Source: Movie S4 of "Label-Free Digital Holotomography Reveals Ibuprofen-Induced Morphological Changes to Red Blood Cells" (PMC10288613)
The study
The authors use digital holotomographic microscopy, a label-free laser method that maps refractive index in 3D, to follow living human red blood cells exposed to a range of ibuprofen concentrations (0.25 to 3 mM).

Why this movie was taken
It is one of a series, one movie per concentration. File order and the supplement's legends make this 1.5 mM; the journal's online caption says 3 mM, so the dose is not certain. Finger-prick blood from a healthy donor, diluted 1:1000 in PBS, settles in a dish at 25 °C. Ibuprofen in PBS (50 µl into 250 µl) is added about 40 s after recording starts. There is no stain: grey level is taken to show refractive index, which in red cells reflects mainly haemoglobin. Single panel; stated as one tomogram every 2 s for 20 min, though only about half the file's frames are distinct. No clock is visible in the frames checked. Scale bar 10 µm.

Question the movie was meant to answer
Does this dose of ibuprofen affect the shape of red cells, and if so, how does any effect develop over the recording?

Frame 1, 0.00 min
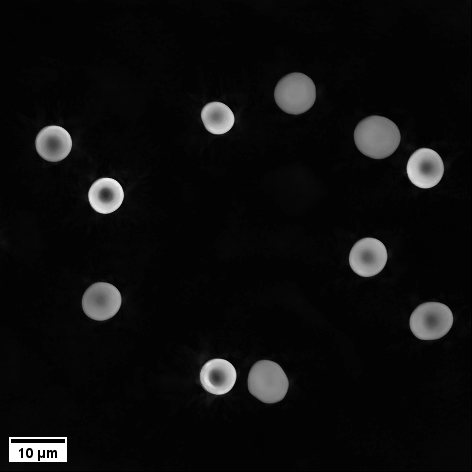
These are human red blood cells, each a membrane bag packed with haemoglobin, with no nucleus or organelles. A lipid bilayer, tethered through proteins such as band 3 to a spectrin-actin skeleton, encloses too little volume to fill a sphere, and this excess area lets the cell rest as a flexible biconcave disc. Shape is also sensitive to the area balance between the two bilayer leaflets. Ibuprofen, an amphipathic weak acid that is mostly anionic at neutral pH, would be expected from other work to expand the outer leaflet and push the membrane outward into spicules (echinocytes). The experiment asks whether this dose does so.

The drug has not yet been added, so this is the baseline. All eleven cells have smooth outlines without spicules, round to slightly oval and about 6–8.5 µm across. Eight show the low-signal centre expected where a disc or shallow cup thins, and one of these has a lopsided dimple, perhaps a cup or a tilted cell. Three broader cells give a weaker, nearly uniform signal, so they may be flatter; the contrast alone cannot separate thickness from haemoglobin concentration. The cells are separate, so each can be followed as its own control. Albumin-free PBS and glass can themselves cause crenation, so later spicules would not prove a drug effect alone.

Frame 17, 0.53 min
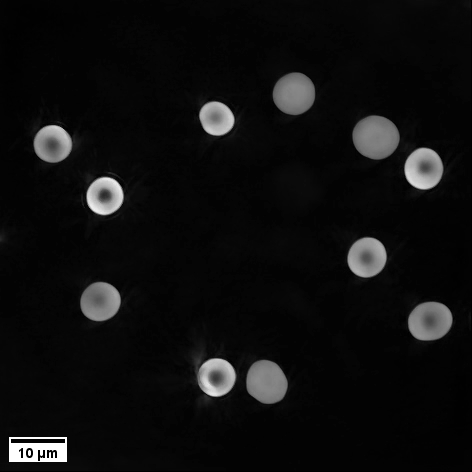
The red cells hold their resting shapes: all eleven keep smooth outlines with no spicules, and the eight with a low-signal centre keep it, so the balance between membrane and skeleton that sets the biconcave shape appears undisturbed. The cell with the off-centre dimple stays lopsided and the three broad, uniform cells stay uniform, which suggests stable differences between cells. Nearly half a minute in albumin-free PBS near glass has not visibly crenated them or changed their widths, although slower crenation remains possible.

Late in the interval, between about 0.47 and 0.53 min, all the cells shift together by about 0.2 µm and all eleven become wider: the broad cells by about 0.1 µm, the thick-rimmed ones by 0.15–0.35 µm. Dimples keep their depth, so water entry is not indicated. A shared step like this may be a focus or stage disturbance, perhaps from the pipette, but thick discs would also widen most if they were starting to flatten. Ibuprofen is due at about 0.67 min, only approximately, so the clean baseline ends at 0.47 min.

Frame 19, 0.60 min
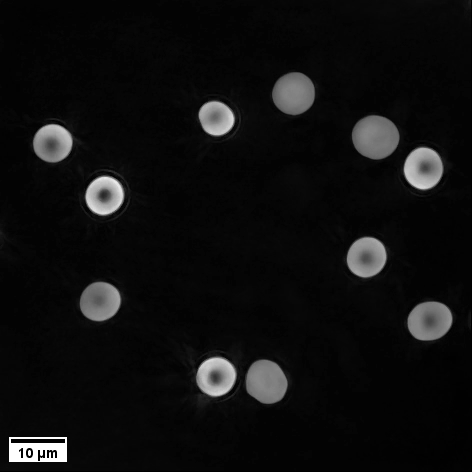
The red cells keep smooth outlines over these four seconds: none has spicules, and the eight with low-signal centres still have them. They nevertheless go on widening, the thick-rimmed cells by up to about 0.24 µm more and the broad ones by less than 0.1 µm, while faint rings now surround the strongest-signal cells. The cells hardly shift this time, so the widening is not simply the earlier step of the dish.

Water entry would be expected to begin filling the dimples, yet these cells keep a strong rim and a distinct centre. Two readings remain. A continuing focus or reconstruction change could spread the edges of the strongest-signal cells. Alternatively, thick discs and shallow cups may be opening toward flatter, wider discs, which is how they would first respond if the added solution were already reaching them. The cell paired with a broad neighbour has a more even rim, which fits either reading. This interval is therefore no longer a secure baseline.

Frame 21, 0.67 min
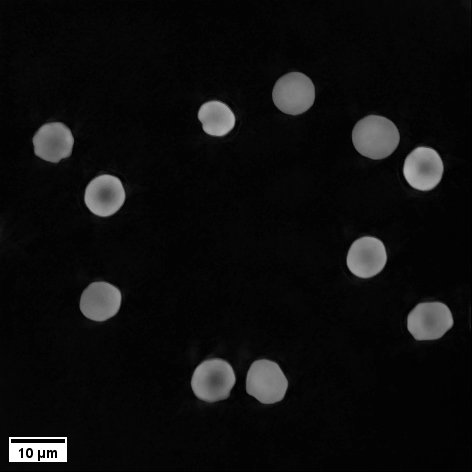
The red cells abruptly leave their disc shape within about four seconds, close to the nominal addition time, so ibuprofen has probably reached them. The left-most cell turns polygonal with a small notch, the lopsided upper-centre cell gains a deep indentation, the oval cell develops corners, and both members of the close pair become angular. Dimples also fade and strong rims weaken, most clearly in the thick-rimmed cells, which widen further, while two broad, uniform cells stay smooth, arguing against a simple brightness change.

Angular outlines without distinct spicules fit echinocyte I, a disc with undulations around its rim [PMC6474605]. Ibuprofen anions probably insert into the outer leaflet faster than the bilayer can rebalance, first flattening cups and thick discs and then making the membrane buckle against its spectrin skeleton; ATP depletion would be too slow. An osmotic or pH jump from the added solution remains possible. The high-signal pair member widens from about 7.4 to 8.2 µm as its centre moves about 0.9 µm. Its neighbour stays still, so a cup opening unevenly fits better than a push by flow.

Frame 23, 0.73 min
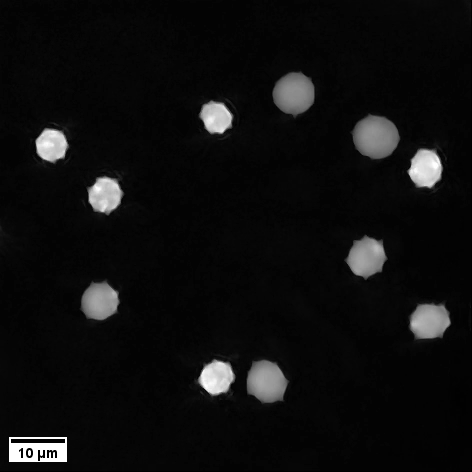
All eleven red cells become echinocytes within about four seconds: each now carries spicules spaced around its rim, and the remaining dimples are gone. This supports outward membrane buckling, with ibuprofen anions probably expanding the outer leaflet while the stretched spectrin skeleton limits each bulge to a short, regular point. Spicules all around every cell argue against flow or tilt, although a pH or osmotic jump from the added solution could still contribute.

The response is graded. Five thick-rimmed cells go furthest, shrinking from about 6.7–8.2 to 5.8–6.5 µm across with a stronger, mottled signal; the bright patches are probably spicules facing the objective. Three intermediate cells narrow by about 0.5–0.9 µm, to roughly 7 µm. A normal red cell rounding at constant volume would approach these widths, so rounding may suffice, but water loss is also possible. The three broad cells narrow least, by 0.25–0.4 µm. The two that looked spared were only delayed: they now bear small, sparse points, perhaps because glass adhesion or a different surface-to-volume ratio resists rounding.

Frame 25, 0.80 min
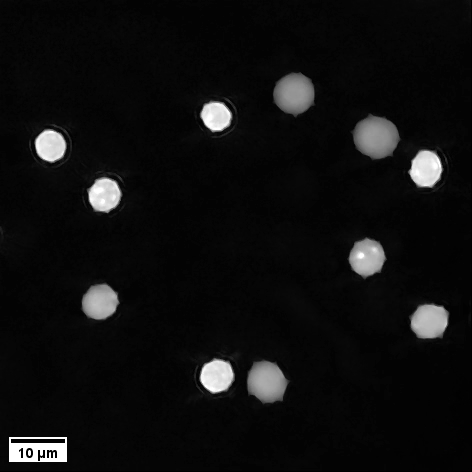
The most affected red cells move from spiculated echinocytes toward spheroechinocytes, which are nearly spherical with only short points left. The left-most cell leads: its rim is almost smooth, its mottling has evened out, and it is about 5.8 µm across. The upper-centre cell and the high-signal pair member follow, while the left-middle cell keeps bright spots and small spicules. This is not recovery, because the cells stay narrow and no dimple returns.

Continued outer-leaflet expansion probably splits the spicules into finer ones. Surplus membrane may now lie in crenations too small to resolve, or be shed as vesicles, though none are visible. A normal-volume sphere is about 5.6 µm wide, so rounding alone still suffices without water loss.

Three intermediate cells lag by seconds: they narrow by another 0.3–0.4 µm and their signal rises, and one gains two bright spots, probably spicules seen end-on. The three broad cells narrow by only about 0.2 µm and keep their small points, so cells differ in how fast or how far they respond.

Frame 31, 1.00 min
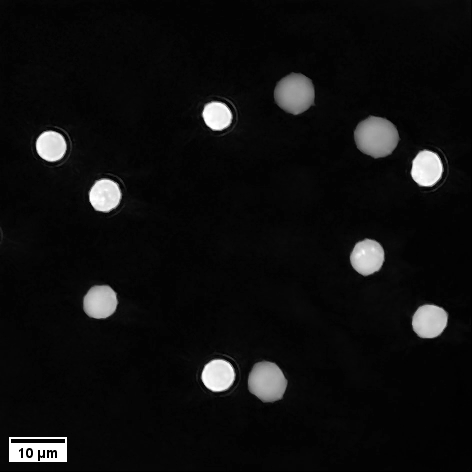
All eleven red cells now blunt their points, so the move toward spheroechinocytes has spread beyond the first responders. Blunting is fastest at first and then slows, as if the membranes are nearing a new balance. The left-most cell and the high-signal pair member become almost smooth, about 5.7 and 6.1 µm across. The three intermediate cells shrink from roughly 6.5–6.7 to 6.3–6.4 µm, partly because their spicules retract. In one, two bright spots become several smaller ones, supporting the idea that spicules subdivide as the outer leaflet keeps expanding.

The broad cells follow the same path. Their points blunt to faint corners, although the uppermost keeps one small point, and they narrow by about 0.15–0.25 µm, much as the intermediate cells do over the same twelve seconds. They still remain 7.2–7.8 µm wide, perhaps because glass adhesion or their surface-to-volume ratio limits how far they can round. No dimple returns in any cell, so recovery is not evident. The left-middle cell stays mottled and the right-most bright cell oval, so rounding remains uneven.

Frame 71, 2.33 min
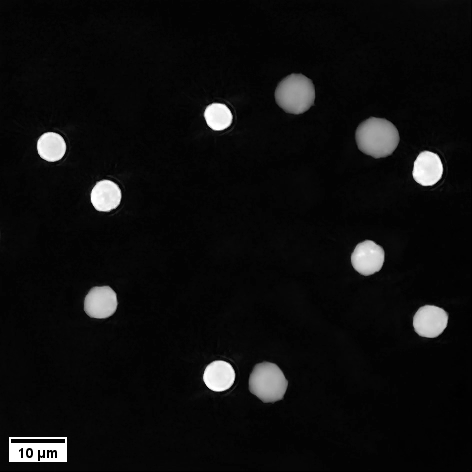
The red cells have largely settled into their new shapes: the fast phase ended by about 1 min, and over the next 80 s no cell regains a dimple or grows fresh spicules. Ibuprofen's neutral form should cross the bilayer quickly, so the lasting shape suggests the leaflet imbalance persists, probably because the anion is disfavoured by the negatively charged inner leaflet.

Remaining changes are slow and small. Mottling softens in the left-middle cell, and the two upper broad cells lose a little more of their corners while staying about 7.3–8 µm wide. The broad cell of the pair stays angular, and the right-most bright cell stays oval. Glass adhesion or different cell geometry may hold these shapes; relaxation seems less likely without clear further change.

The high-signal cells look 0.2–0.4 µm narrower, but their surrounding rings fade too, reversing the pre-drug optical change, so I would not infer water loss. No cell has visibly lysed or lost its haemoglobin signal.

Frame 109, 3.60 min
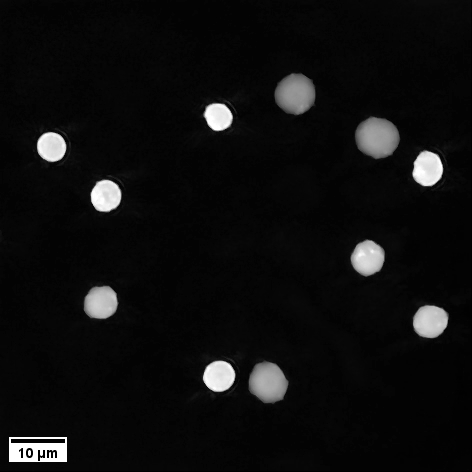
The red cells largely hold their drug-altered shapes, but the less rounded ones begin to relax very slightly. Over these 76 seconds the three broad cells widen by about 0.1 µm and their signal falls by about 3% as the same haemoglobin spreads over more area. The five most rounded cells change by no more than about 0.01 µm, so a focus or scale change shared by the whole field does not explain it. None regains a dimple and none loses its haemoglobin signal. A balance reached within seconds fits ibuprofen rapidly equilibrating between buffer and membrane, with the skeleton resisting further bending.

Surface relief also returns faintly. The upper-centre cell, smooth-edged at 2.33 min, starts to raise one small rim point. The two upper broad cells show their points slightly more clearly, and the mid-right cell's bright spots, probably spicules facing the objective, stand out more. The broad cells are therefore no longer smoothing, which weakens the idea that they are simply late on the way to spheres. The bilayer may be slowly redistributing drug or lipid after the initial surge.

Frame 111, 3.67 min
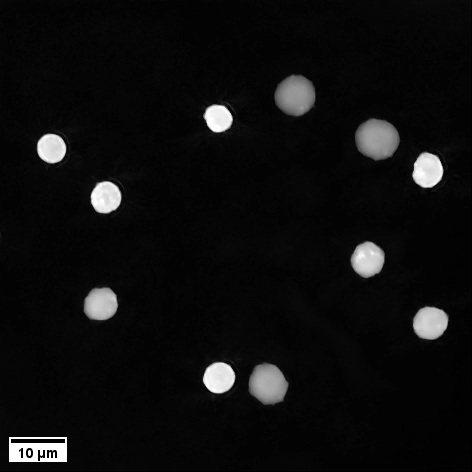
The red cells do not visibly change shape over these four seconds: all eleven keep their width and outline, none regains a dimple, and none loses its haemoglobin signal. The membrane therefore still appears close to the balance it reached within the first minute, with outer-leaflet expansion probably offset by the skeleton's resistance.

All the cells shift together by about 0.3 µm, so the dish or image moved rather than the cells. Their spacing is preserved, and the surface bumps that can be followed keep their orientation, including the small point on the upper-centre cell and the left-middle cell's mottling. The cells therefore did not roll, which fits cells resting on or adhering to the glass, although so small a step is a weak test.

The mid-right cell's bright spots look slightly softer after the shift, probably from a small focus change. The broad cells keep the slight width they had gained since 2.33 min, so that gain does not depend on the position of the dish.

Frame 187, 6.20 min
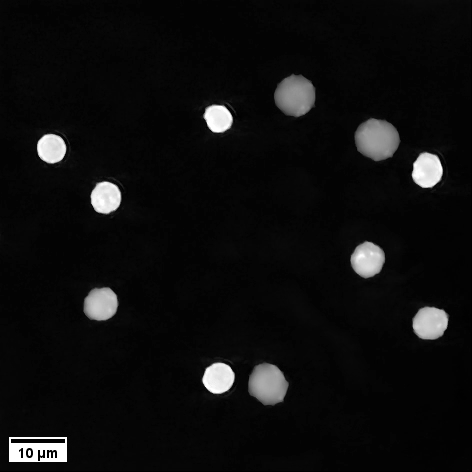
The less rounded red cells continue a slow, partial relaxation. Over these two and a half minutes the three broad cells widen by about another 0.1 µm and the mid-right and lower-right cells by about half that, while the five most rounded cells change by 0.05 µm or less. No dimple returns and no haemoglobin signal is lost, so this is neither full recovery nor progress toward lysis. Ibuprofen presumably remains partitioned between buffer and bilayer and keeps the outer leaflet expanded, though perhaps slightly less than at first.

Spicules re-sharpen in the same cells. Rim points stand out more on the broad cells, the lower-right cell has a more distinct corner and a more mottled surface, and the upper-centre cell's main point is clearer. The left-most cell stays smooth and round. Relaxation toward a less rounded echinocyte would both widen a cell and deepen its points. Continuing crenation on glass would sharpen points but gives no obvious reason to widen. Differences between cells persist, which fits stable geometry or adhesion better than delayed drug arrival.

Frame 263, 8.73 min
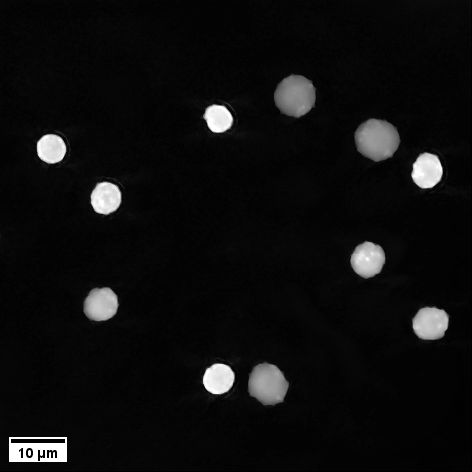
The slow relaxation continues in the less rounded red cells while the rest hold their drug-altered shapes. The uppermost broad cell widens by about 0.13 µm, the other two broad cells and the mid-right and lower-right cells by about 0.05–0.08 µm, and the most rounded cells stay the same. None regains a dimple, and none loses its haemoglobin signal. Eight minutes after the fast response, neither lipid transport between leaflets nor skeletal remodelling has restored a disc. The drug was not washed out, so the bath can probably keep the membrane supplied with ibuprofen, and the persistence does not tell us whether the change is reversible.

The left-most cell and the high-signal pair member remain nearly smooth, while the broad cells keep small rim points. The mid-right cell's surface spots become more compact and one appears near its centre, probably as spicules facing the objective sharpen or move, and the lower-right cell's corners grow more distinct. The points therefore seem to reorganise slowly rather than stay frozen.

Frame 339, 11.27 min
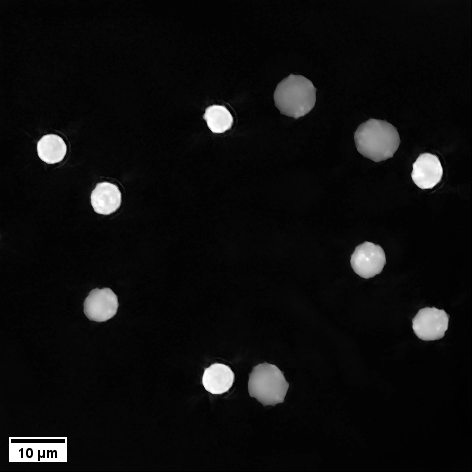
More than 10 min after ibuprofen, the less rounded red cells are still relaxing slowly. The uppermost broad cell widens by about 0.2 µm, back to roughly its starting width of 7.7 µm, the other broad cells and the mid-right cell gain about 0.1 µm, and the most rounded cells stay within 0.1 µm. No dimple returns and no haemoglobin signal is lost, so neither full recovery nor lysis is visible.

The broad cells' rim points also become crisper. On the uppermost one they regroup along the rim: some fade or move, and by about 11 min the top and bottom points stand out more. Spicules here are therefore not fixed in place, even though the cell as a whole hardly moves. A focus drift would not widen broad cells and spare rounded ones. A slow shift of ibuprofen or lipid between leaflets could lessen the outer-leaflet excess and let the cell spread; glass-induced crenation or ATP decline would sharpen points but would not be expected to widen it. The near-spherical left-most cell and high-signal pair member stay smooth, perhaps because any remaining crenations are too fine to resolve.

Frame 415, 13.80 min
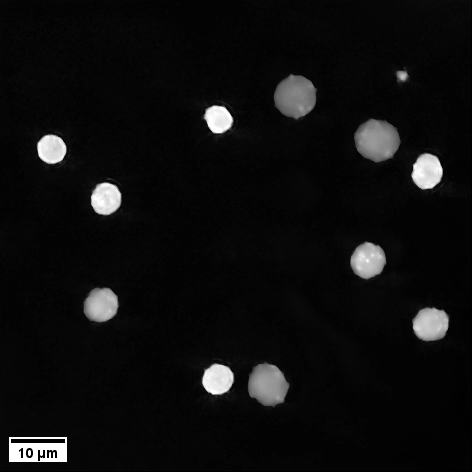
The slow relaxation levels off: over these two and a half minutes the broad and intermediate red cells change width by less than 0.05 µm, no cell regains a dimple, and none loses its haemoglobin signal. The rim points on the broad cells change little. The membranes look close to a second balance, less rounded than at 2 min but still crenated, with ibuprofen presumably remaining in the bath.

A new body about 2 µm across enters from the field edge beyond the two upper broad cells at about 12.3 min. It is blurred at first, then sharpens as it drifts roughly 12 µm and slows, as expected for something settling from the buffer and meeting the glass. Its size and slightly irregular outline suit a platelet, since this is whole finger-prick blood, but debris or a red-cell fragment is possible. It is unlikely to be a piece shed by these cells, because it comes from outside the field and none visibly loses material.

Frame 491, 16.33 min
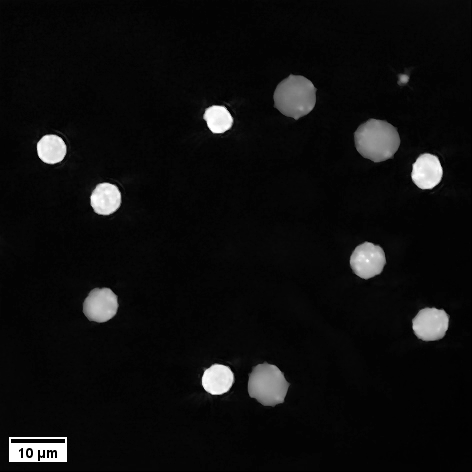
The red cells stay in their partly relaxed, crenated shapes, almost 16 min after ibuprofen. Widths change by 0.1 µm or less, with small gains shared by rounded and broad cells alike, and neither a returning dimple nor lysis is visible. The main rim points on the broad cells, and the small point on the upper-centre cell, stay in nearly the same places. Such positions fit spicules held by the spectrin skeleton, in a membrane near balance with drug still in the bath. The mid-right cell's spots vary slightly, but with no steady direction.

The small body near the broad cells creeps about 0.6 µm, its compact core gives a weaker signal and looks slightly smaller, and fine processes grow out from it to nearly 3 µm from its centre. They keep their directions and lengthen, unlike the streaks that flickered around it while it drifted, and the neighbouring red cells do not blur. This fits a platelet settling on glass, flattening and extending filopodia, although nothing here identifies it by marker.

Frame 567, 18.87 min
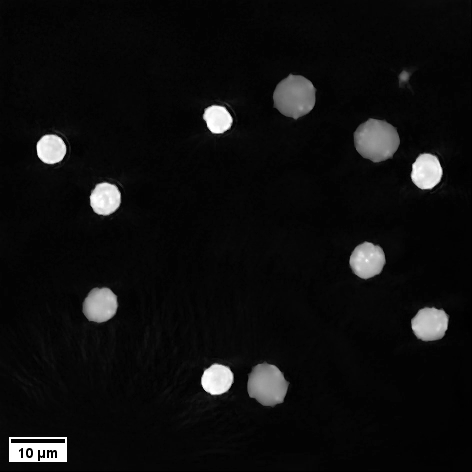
The red cells remain in their partly relaxed, crenated shapes about 18 min after ibuprofen: all eleven keep their width over this interval, no dimple returns and none loses its haemoglobin signal. The broad cells' main rim points and the upper-centre cell's small point stay in place, so slow crenation on glass or from ATP loss still adds nothing visible. The main response took seconds, relaxed slightly over ten minutes, and is now steady, which fits drug partitioning into the membrane to a lasting balance. Without washout or an untreated control, reversibility and the drug's exact share remain open.

The small body near the broad cells has almost stopped moving, while its core weakens further and becomes elongated, with about three fine extensions in steady directions. The red cells beside it stay sharp, so defocus is a poor explanation, and a platelet attaching, flattening and extending filopodia is likely though not proven. Faint streaks sweep across the lower cells late, from the lower-right toward the lower-left over about 40 s, and probably reflect optical interference rather than fibrin.

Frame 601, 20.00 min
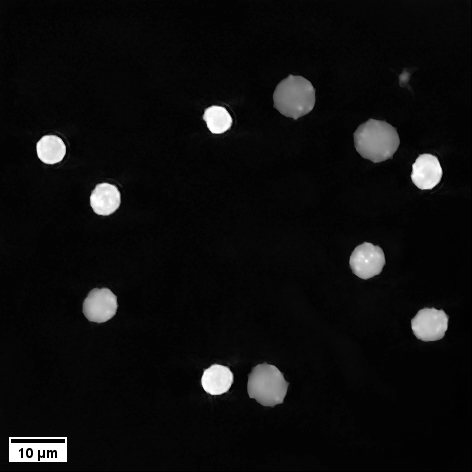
The red cells end the recording crenated, over 19 min after ibuprofen. All eleven keep their width over this last minute, no dimple returns, none lyses, and the broad cells' main rim points and the upper-centre cell's small point stay in place. At this uncertain dose, the response was therefore rapid crenation and rounding in seconds, uneven between cells, then a slow, partial relaxation of the less rounded cells to a plateau by about 11–14 min. Outer-leaflet expansion by ibuprofen held against the spectrin skeleton remains the likeliest cause, but the movie does not measure leaflet area or, without a vehicle control and washout, exclude effects of the added solution or test reversibility.

The streaks near the lower-left cell converge on a blurred body that appears at the field edge for about 20 s, and they are gone by about 19.7 min. This supports diffraction from something drifting in the buffer, not fibrin. The small body near the broad cells stays put, faint, with fine extensions, so an attached platelet remains likely but unproven.

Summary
Red cells hold a biconcave disc because excess membrane, a spectrin skeleton and a balance between bilayer leaflets set their curvature. Until about 0.47 min all eleven cells were smooth and steady, and eight kept a low-signal centre. From 0.53 min every cell widened, thick-rimmed cells most, either from a focus disturbance or because thick discs were flattening as the solution arrived. By 0.67 min most were angular; by 0.73 min every cell had spicules and no dimple. Ibuprofen anions probably expanded the outer leaflet faster than the skeleton could accommodate. By 1.0 min the points had blunted. The most responsive cells narrowed from about 6.1–7.2 µm at the start to 5.2–6.0 µm by 2.33 min, as spheroechinocytes would, while three broad, weak-signal cells lost only about 0.4–0.6 µm.

The cells then stayed crenated to 20 min, with no return to discs and no lysis, but not all stood still. From about 2.3 to 11–14 min the broad cells re-widened by 0.36–0.56 µm, the intermediate cells by 0.2–0.3 µm, and their spicules sharpened, while the most rounded cells stayed within 0.1 µm. Because only some cells in the field changed, focus is a poor explanation. This is a slow, partial relaxation.

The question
The addition was followed by a clear shape change: smooth discs at 0.00 min, spiculated echinocytes at 0.73 min, and rounded or blunt-pointed cells at 2.33 min. The effect began within seconds, was nearly complete by 1 min, differed between cells, relaxed slightly, and persisted to 20.00 min.

The movie answers clearly whether and how shape changed, but only partly whether ibuprofen caused it. Its companions help. In the recordings labelled 0.25 and 0.5 mM, cells also crenated at once, yet most regained dimples by 20 min (8 of 8 and 6 of 8 dimpled cells); at the dose labelled 1 mM, as here, none did. Persistence therefore depends on dose, which glass and PBS alone do not explain. No vehicle control excludes an effect of the added solution on the first seconds. The dose is uncertain (1.5 or 3 mM), the mechanism is inferred, and washout was not tested. Reversal is, from other work, possible until pinched-off membrane leaves a smooth sphere [PMC6474605].

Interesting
Cells overshoot, then partly relax: points blunt by 1 min and are crisper by 11.27 min, and the uppermost broad cell is back to its starting width by then. A companion 3D rendering of one cell that also stays crenated smooths by 1–3.6 min and grows clearer bumps by 8.7–11 min. A concentrated plume of drug may have met the cells before mixing, or ibuprofen may have slowly reached the inner leaflet. I am fairly confident of the relaxation, not of its cause. Test with premixed perfusion and washout.

The response follows the starting state. Thick-rimmed, high-signal cells narrow most and do not re-widen; broad, uniform cells narrow least and relax most. Adhesion, surface-to-volume ratio or cell age could explain this. I am confident of the difference, not its cause. Measure volume, area and haemoglobin mass from the tomograms, and repeat on non-adhesive coatings.

Spicules may have preferred sites. The broad pair member's right and lower corners persist, blunted, from 0.73 to 20.00 min, and the upper-centre cell re-grows one rim point after 2.3 min and keeps it. Yet on the uppermost broad cell points regroup along the rim before about 11 min, so sites are not absolute. Local skeletal or adhesion differences could mark them. Moderate confidence. Repeat drug and washout on the same cells, mapping spicules in 3D, then image spectrin.

